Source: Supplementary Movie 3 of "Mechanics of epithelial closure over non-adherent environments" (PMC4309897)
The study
The authors grow sheets of human keratinocytes (HaCaT cells) on micropatterned dishes that leave gaps without extracellular matrix, where cells cannot attach to the surface. They study whether and how the sheet behaves over such gaps, and what part gap size, gap shape, cell-cell junctions and contractile forces play.

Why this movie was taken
It belongs to a series in which the size of the circular gap is varied (100, 150 and 200 µm diameter); this one is the 150 µm gap. HaCaT cells, with no drug or knockdown stated, were seeded at high density on printed fibronectin, left 1-2 h to attach, and floating cells were washed off. The image is phase contrast, single panel. The red tint appears to mark the fibronectin-coated adhesive area, as in the paper's figures; the untinted dark disc is the non-adhesive region, blocked with Pluronics. The printed clock runs from 00:00 to 40:00 h over 101 frames (about 24 min per frame if evenly spaced). Scale bar 50 µm.

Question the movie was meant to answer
What does the edge of the cell sheet do over time at a non-adhesive gap of this size, and does the open area change?

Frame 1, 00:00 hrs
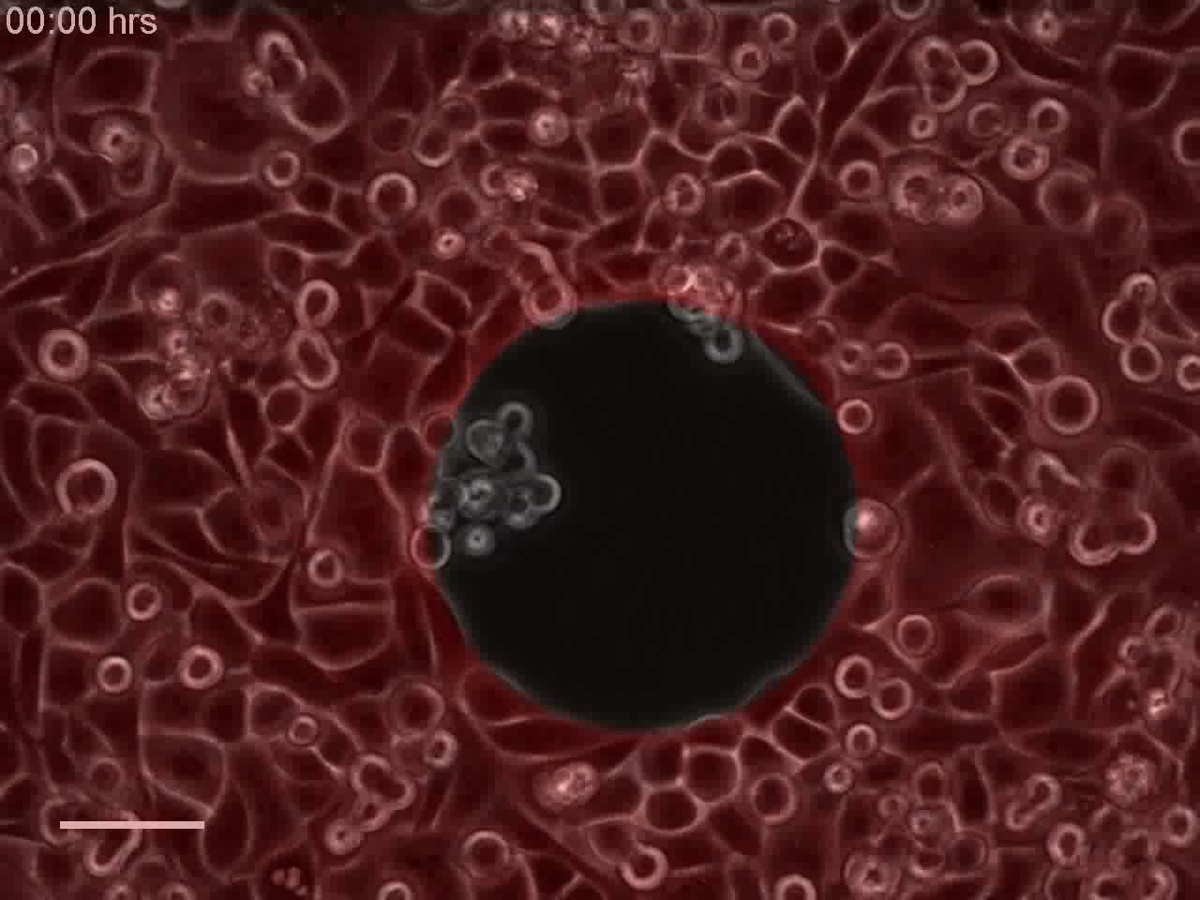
HaCaT keratinocytes form an epithelial sheet held to fibronectin by integrins and to each other by cadherin junctions linked to contractile actomyosin. In other epithelia, gaps close in two ways: edge cells crawl forward on lamellipodia that grip the matrix, or a multicellular actin cable at the rim tightens like a purse string. The Pluronics-blocked disc denies the front cells any foothold, so crawling into it should fail. Any advance would have to come from tension carried through cell-cell junctions, with the cells behind still anchored, and the leading part of the sheet would hang free over the gap. The movie tests whether that can work across 150 µm, several cell diameters.

At the start, the sheet is essentially confluent on the fibronectin, its polygonal and elongated cells meeting at continuous borders, and most of its edge follows the circular adhesive boundary. The exception is at the upper right, where a straight cell edge cuts across a short arc of the circle and so overhangs the Pluronics by a few micrometres, as a taut border anchored at its two ends would. Some rim cells, notably along the lower left, already lie stretched along the boundary, which fits tension along the edge, but actin is not labelled. Many rounded, phase-bright cells sit on the sheet, probably unspread, dividing or dying. A clump of them overhangs the gap on one side, probably held by neighbours rather than by the surface, so it does not count as closure.

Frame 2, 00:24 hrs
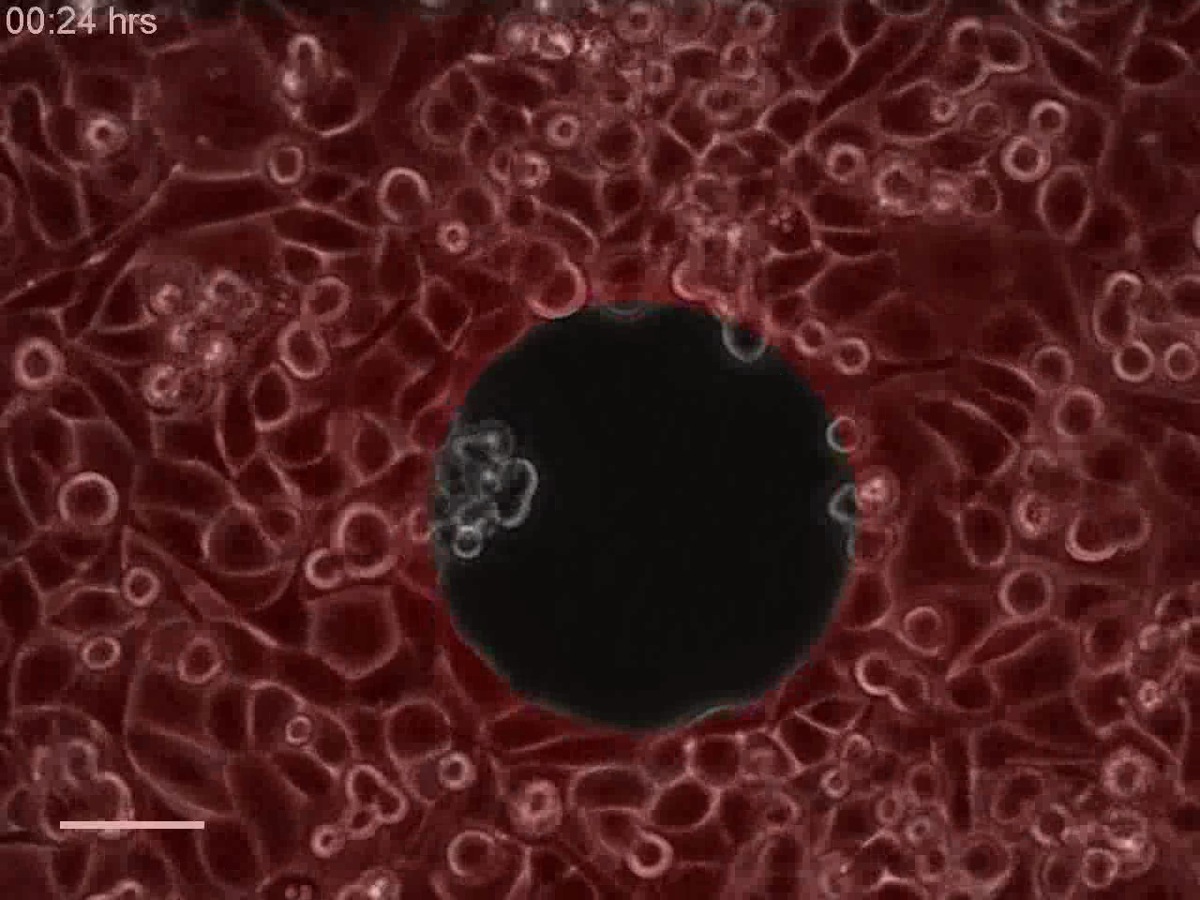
The sheet is remodelling behind the gap but has not yet closed any of it. Over 24 minutes the attached keratinocytes change shape and shift against their neighbours while staying confluent, so they are motile and their junctions can be rearranged. The straight edge that bridged a short arc at the upper right has drawn back to the fibronectin, and the rim now follows the boundary almost all the way round, as expected if front cells find nothing to grip beyond it.

The clearest change over the gap is in the overhanging clump, whose rounded cells draw together and back toward the rim, losing some of their separate outlines. Cadherin contacts and cortical contraction are probably compacting them, which supports the idea that neighbours hold them, though passive drift could contribute. Single rounded or blunt cells also bulge over the upper right and right rim. These are probably loosely attached cells shifting position, since the sheet behind them has not followed.

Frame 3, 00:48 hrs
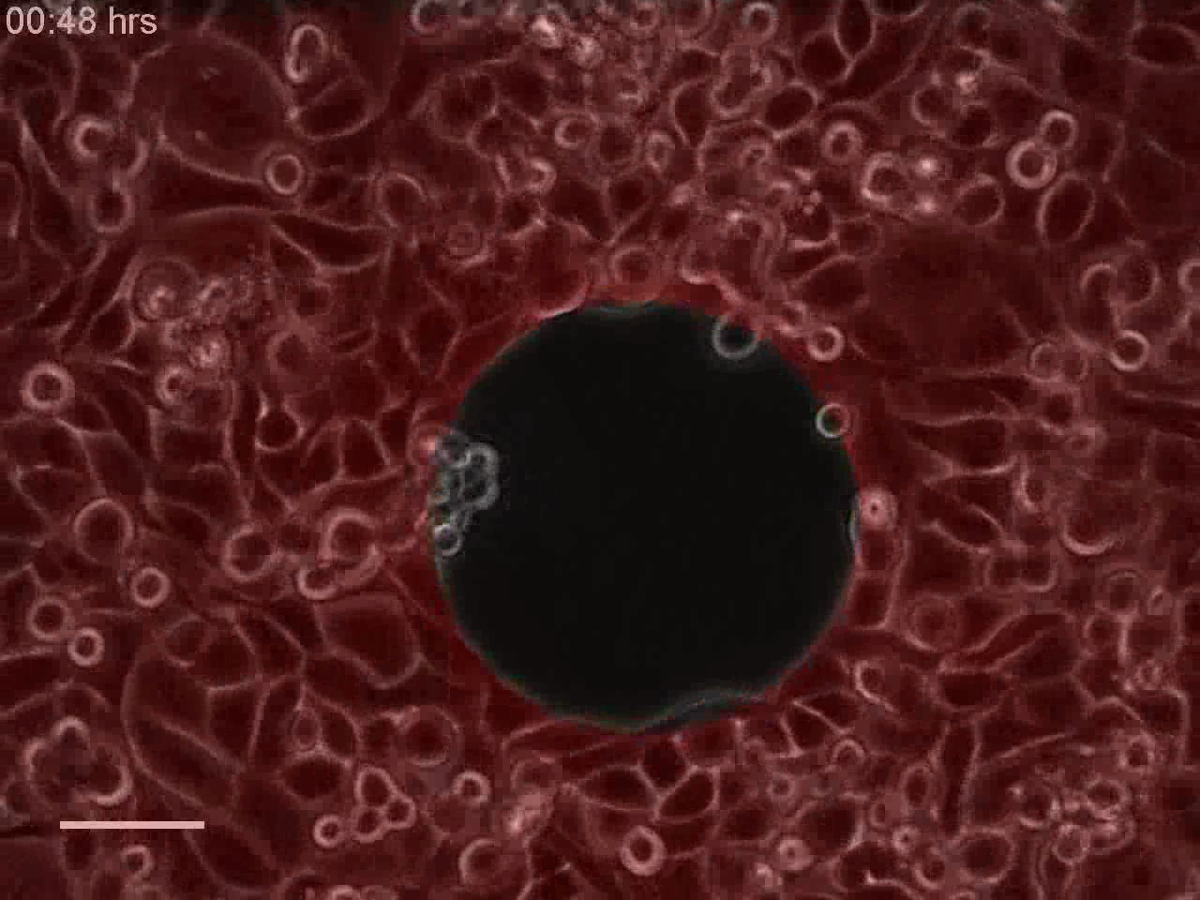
The sheet may be making its first small advance over the non-adhesive surface. At the lower right rim, a shallow, smooth-edged lip seen only faintly at 00:24 now reaches a few micrometres past the fibronectin. A similar sliver at the top has barely changed. Such a lip would be expected if edge cells push out short protrusions while still anchored behind and held by neighbours, but it could equally be a brief protrusion that soon retracts. Most of the rim stays put, and the open area is essentially unchanged.

The overhanging clump keeps compacting and now hugs the rim, and the blunt cell on the right has flattened back to the edge. Both fit cells without a foothold being drawn back by contacts and cortical tension. Two rounded cells at the upper right remain over the gap without spreading. Behind the edge, attached keratinocytes keep changing shape, including a pentagonal cell that lengthens toward the lower rim, so the sheet stays fluid though the gap is not closing.

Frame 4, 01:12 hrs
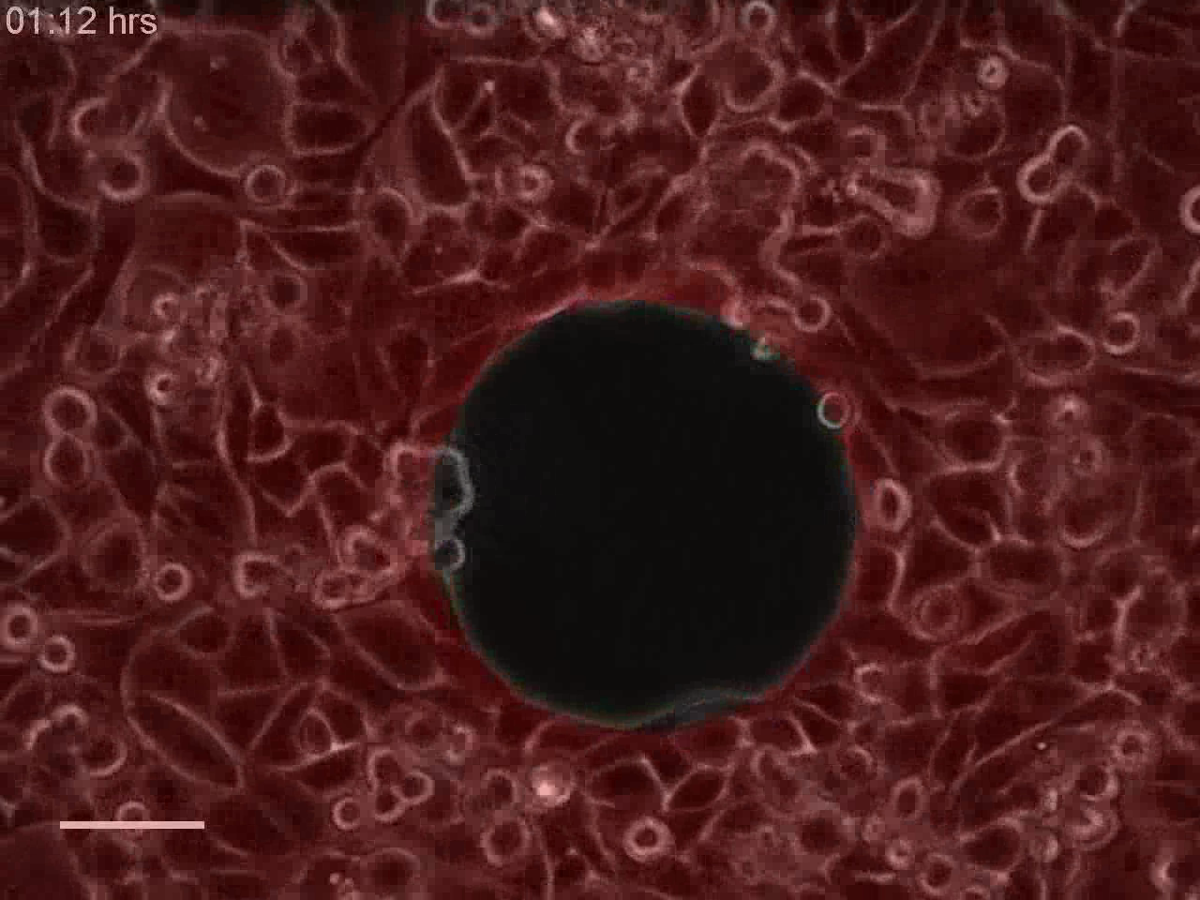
The sheet is still taking in cells on the fibronectin without gaining ground over the gap. To the left of the gap, a rounded cell loses its bright halo and flattens among its neighbours, and another turns from round to irregular. Both are probably late-settling cells whose integrins are now engaging matrix, although re-spreading after rounding is also possible. Attached neighbours keep changing shape without opening the sheet.

Over the Pluronics, the overhanging clump merges further into a smooth-edged body against the rim, with one small rounded cell still distinct below it. Continued cell-cell adhesion and cortical tension would explain this. One of the two rounded cells at the upper right no longer overhangs the gap, leaving only a small bright remnant at the rim; whether it was pulled back or detached is unclear.

The lower-right lip persists but has not clearly advanced, so a quick retraction now looks less likely, while the top sliver has faded. The open area is essentially unchanged.

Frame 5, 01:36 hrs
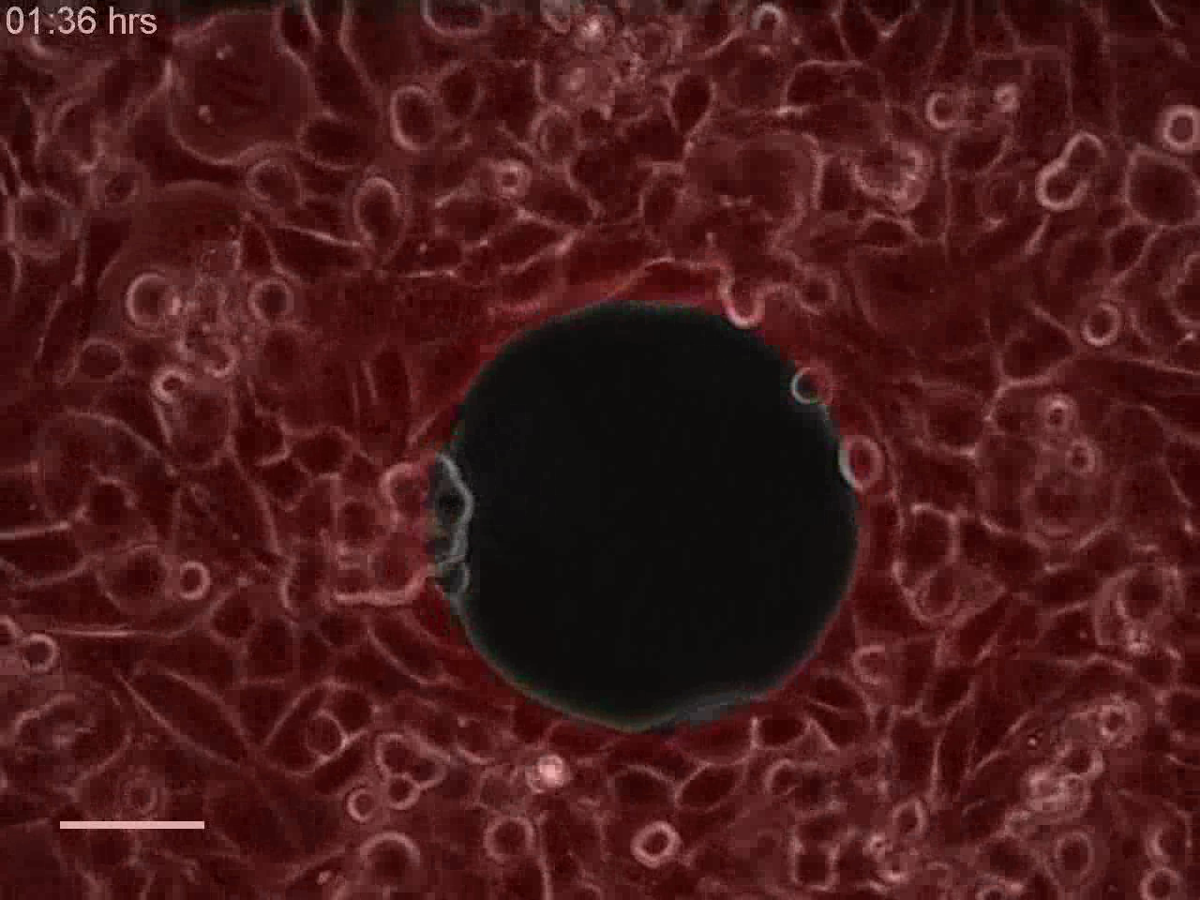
Keratinocytes near the gap are moving along its rim rather than across it. Two rounded cells on the right, if they are the same ones as before, have shifted roughly 10-20 µm in the same direction along the edge. The lower one now just overhangs the Pluronics. A shared direction suggests that moving cells beneath or beside them carry them along, though they could be rolling or crawling independently. Neither spreads over the gap, as expected without matrix to grip.

On the fibronectin, late-settling cells are still joining the sheet. Above the gap, an elongated phase-bright body becomes broader and more ragged, and a neighbouring cell or group flattens, probably as integrin adhesions grow.

The overhanging clump on the left now has a nearly continuous outer border that takes in most of the small cell below it, so contacts there are probably still tightening. The lower-right lip persists without clear gain, and the open area is essentially unchanged.

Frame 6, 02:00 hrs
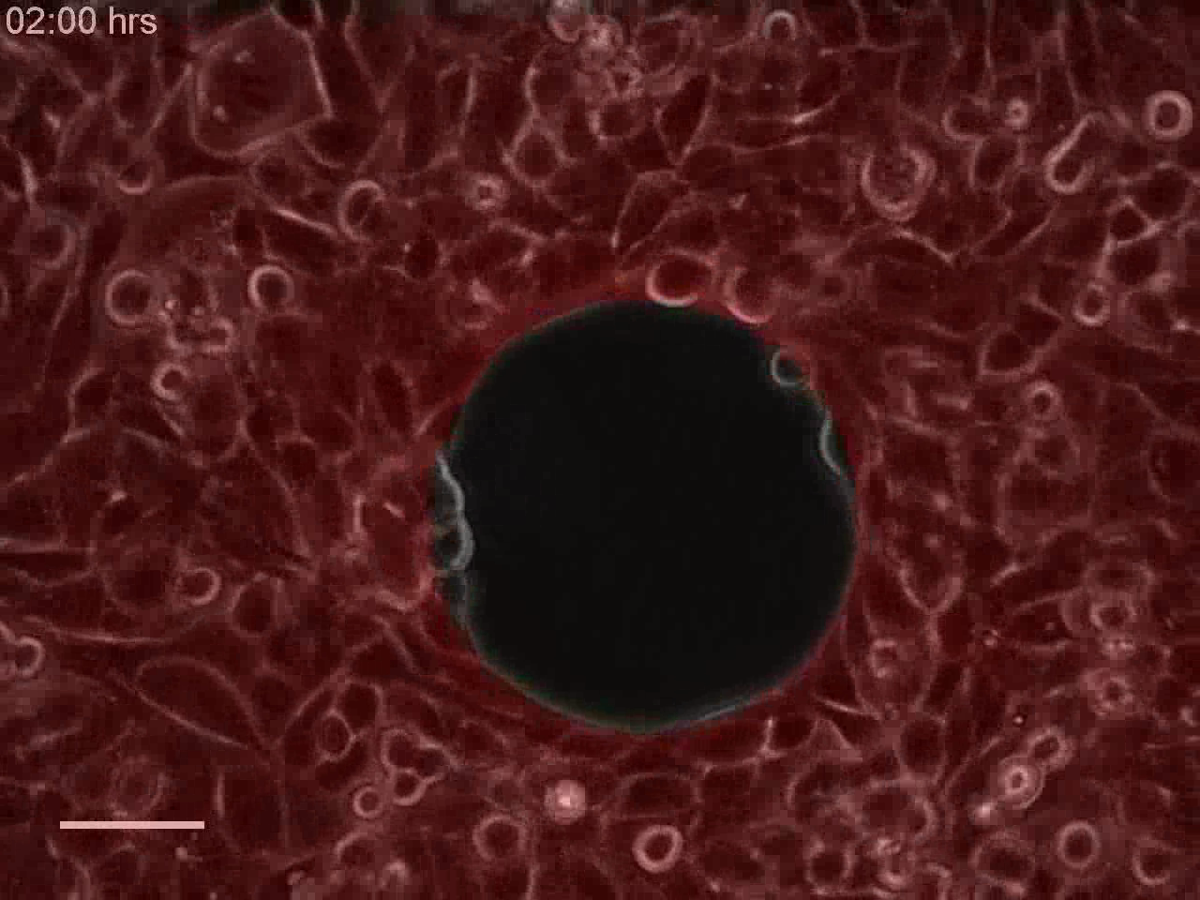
Cells around the gap are circulating along the rim, still without closing it. The two rounded cells on the right have moved roughly 10 µm further in the same direction. Two at the top rim, if they are the pair seen there before, have shifted about 20 µm the same way round. The bulge of the left clump has also slid down its side of the rim, which fits that sense of rotation. This probably reflects edge cells crawling on fibronectin along the boundary and carrying loosely attached neighbours, though independent drift is possible.

The lower right-hand cell has become a shallow cap lying wholly over the Pluronics. Its low profile suggests growing contact with edge cells, since it has no matrix to grip.

The lower-right lip has shrunk to a thin sliver, so my earlier view that retraction was unlikely was wrong. Without adhesion beneath it, the protrusion was probably pulled back by cortical and junctional tension. The open area is essentially unchanged.

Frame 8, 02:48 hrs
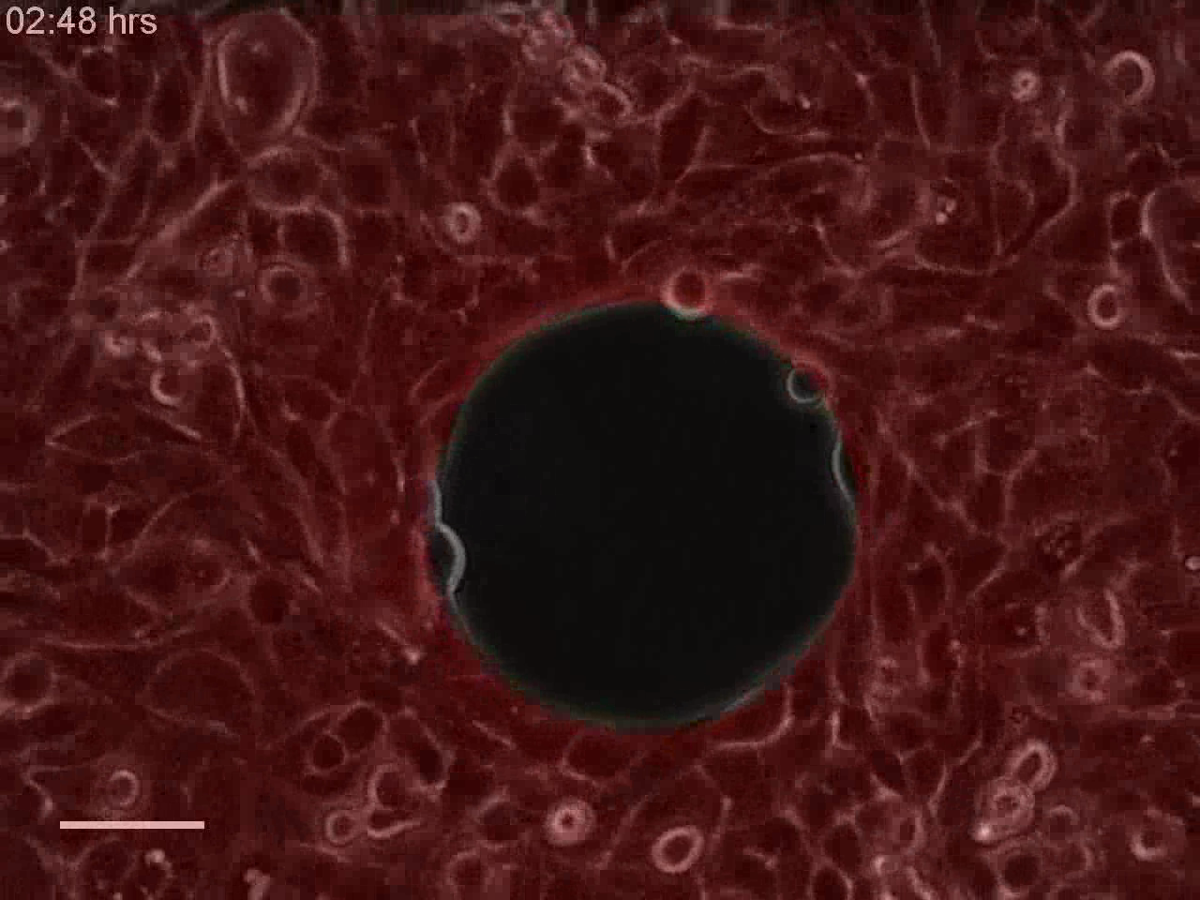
The sheet is still settling onto its fibronectin while the gap stays open. Several rounded cells to the left of the gap and above it lose their bright halos, and one of the two at the top rim vanishes from view by 02:24. Most are probably spreading as integrin adhesions grow, although detachment could explain some losses. Left of the gap, more of the attached cells look long and thin, as expected if they are stretching or crawling.

Over the Pluronics, the left clump loses its ragged lower part and shrinks to one smooth bulge against the rim, probably pulled in by cortical and junctional tension. The cap on the right also becomes shallower, so cells without matrix keep being drawn back.

The cells at the top and right-hand rim reverse, drifting about 5-10 µm back the way they came, while the left bulge creeps on in its previous direction. My earlier picture of circulation around the gap therefore does not hold for long: the cells carrying these bodies probably shift back and forth locally instead of streaming round the rim. The rim itself has not advanced.

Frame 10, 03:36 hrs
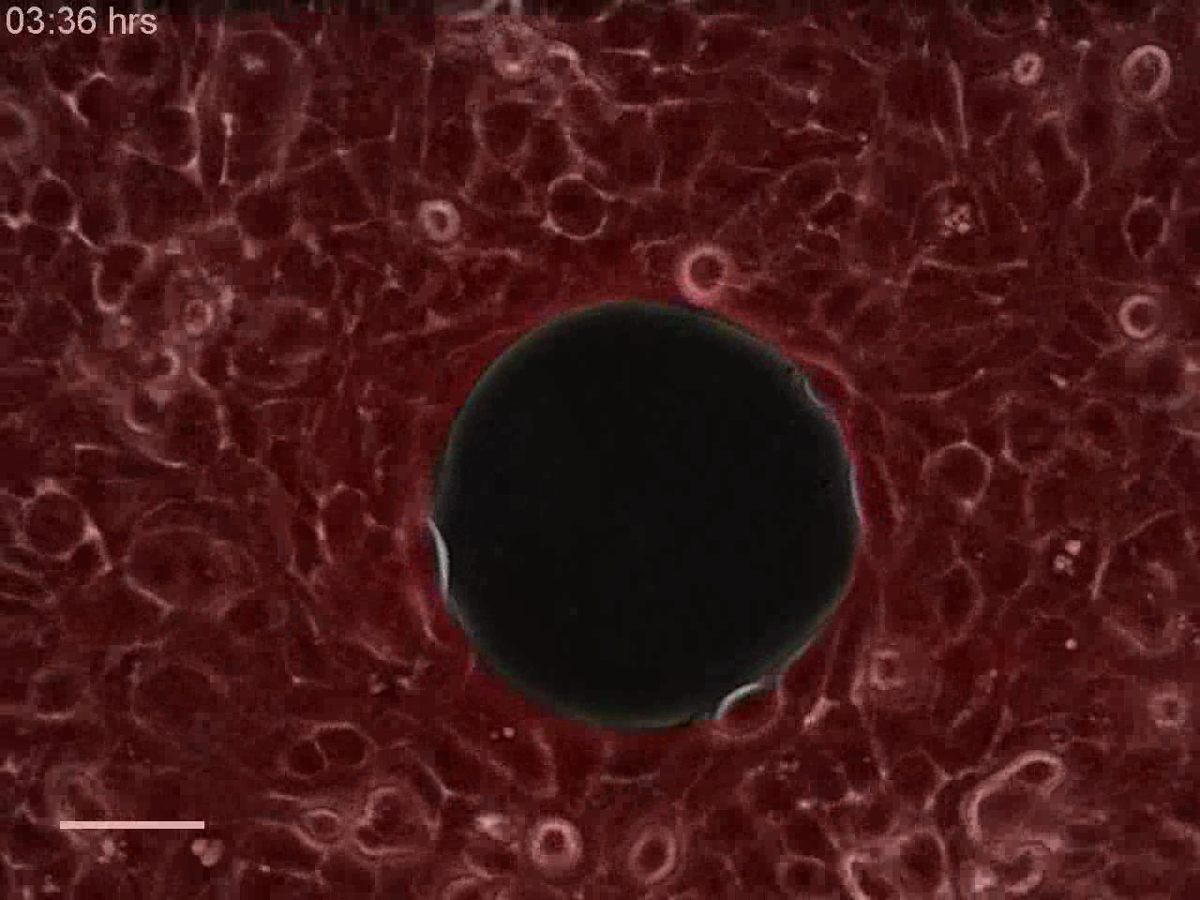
The rim is clearing away cells that hang over the Pluronics, while a new protrusion pushes out elsewhere. The left bulge shrinks to a thin sliver, the right-hand cap almost disappears, and the rounded cell at the upper right, still round at 03:12, flattens to a small lip by 03:36. The top cell, still round, moves roughly 8 µm back onto the sheet. Four withdrawals at separate sites strengthen the case that cortical tension and cell-cell contacts pull unsupported cells inward, probably helped by spreading onto fibronectin.

Between 03:12 and 03:36 an edge cell at the lower right bulges several micrometres over the gap, with a smooth, convex front. It is near where the earlier lip retracted, so edge cells can apparently still push outward there, though holding the ground is another matter. A bleb or a cell rounding up could look similar.

On the fibronectin, another rounded cell left of the gap flattens, and the open area is essentially unchanged.

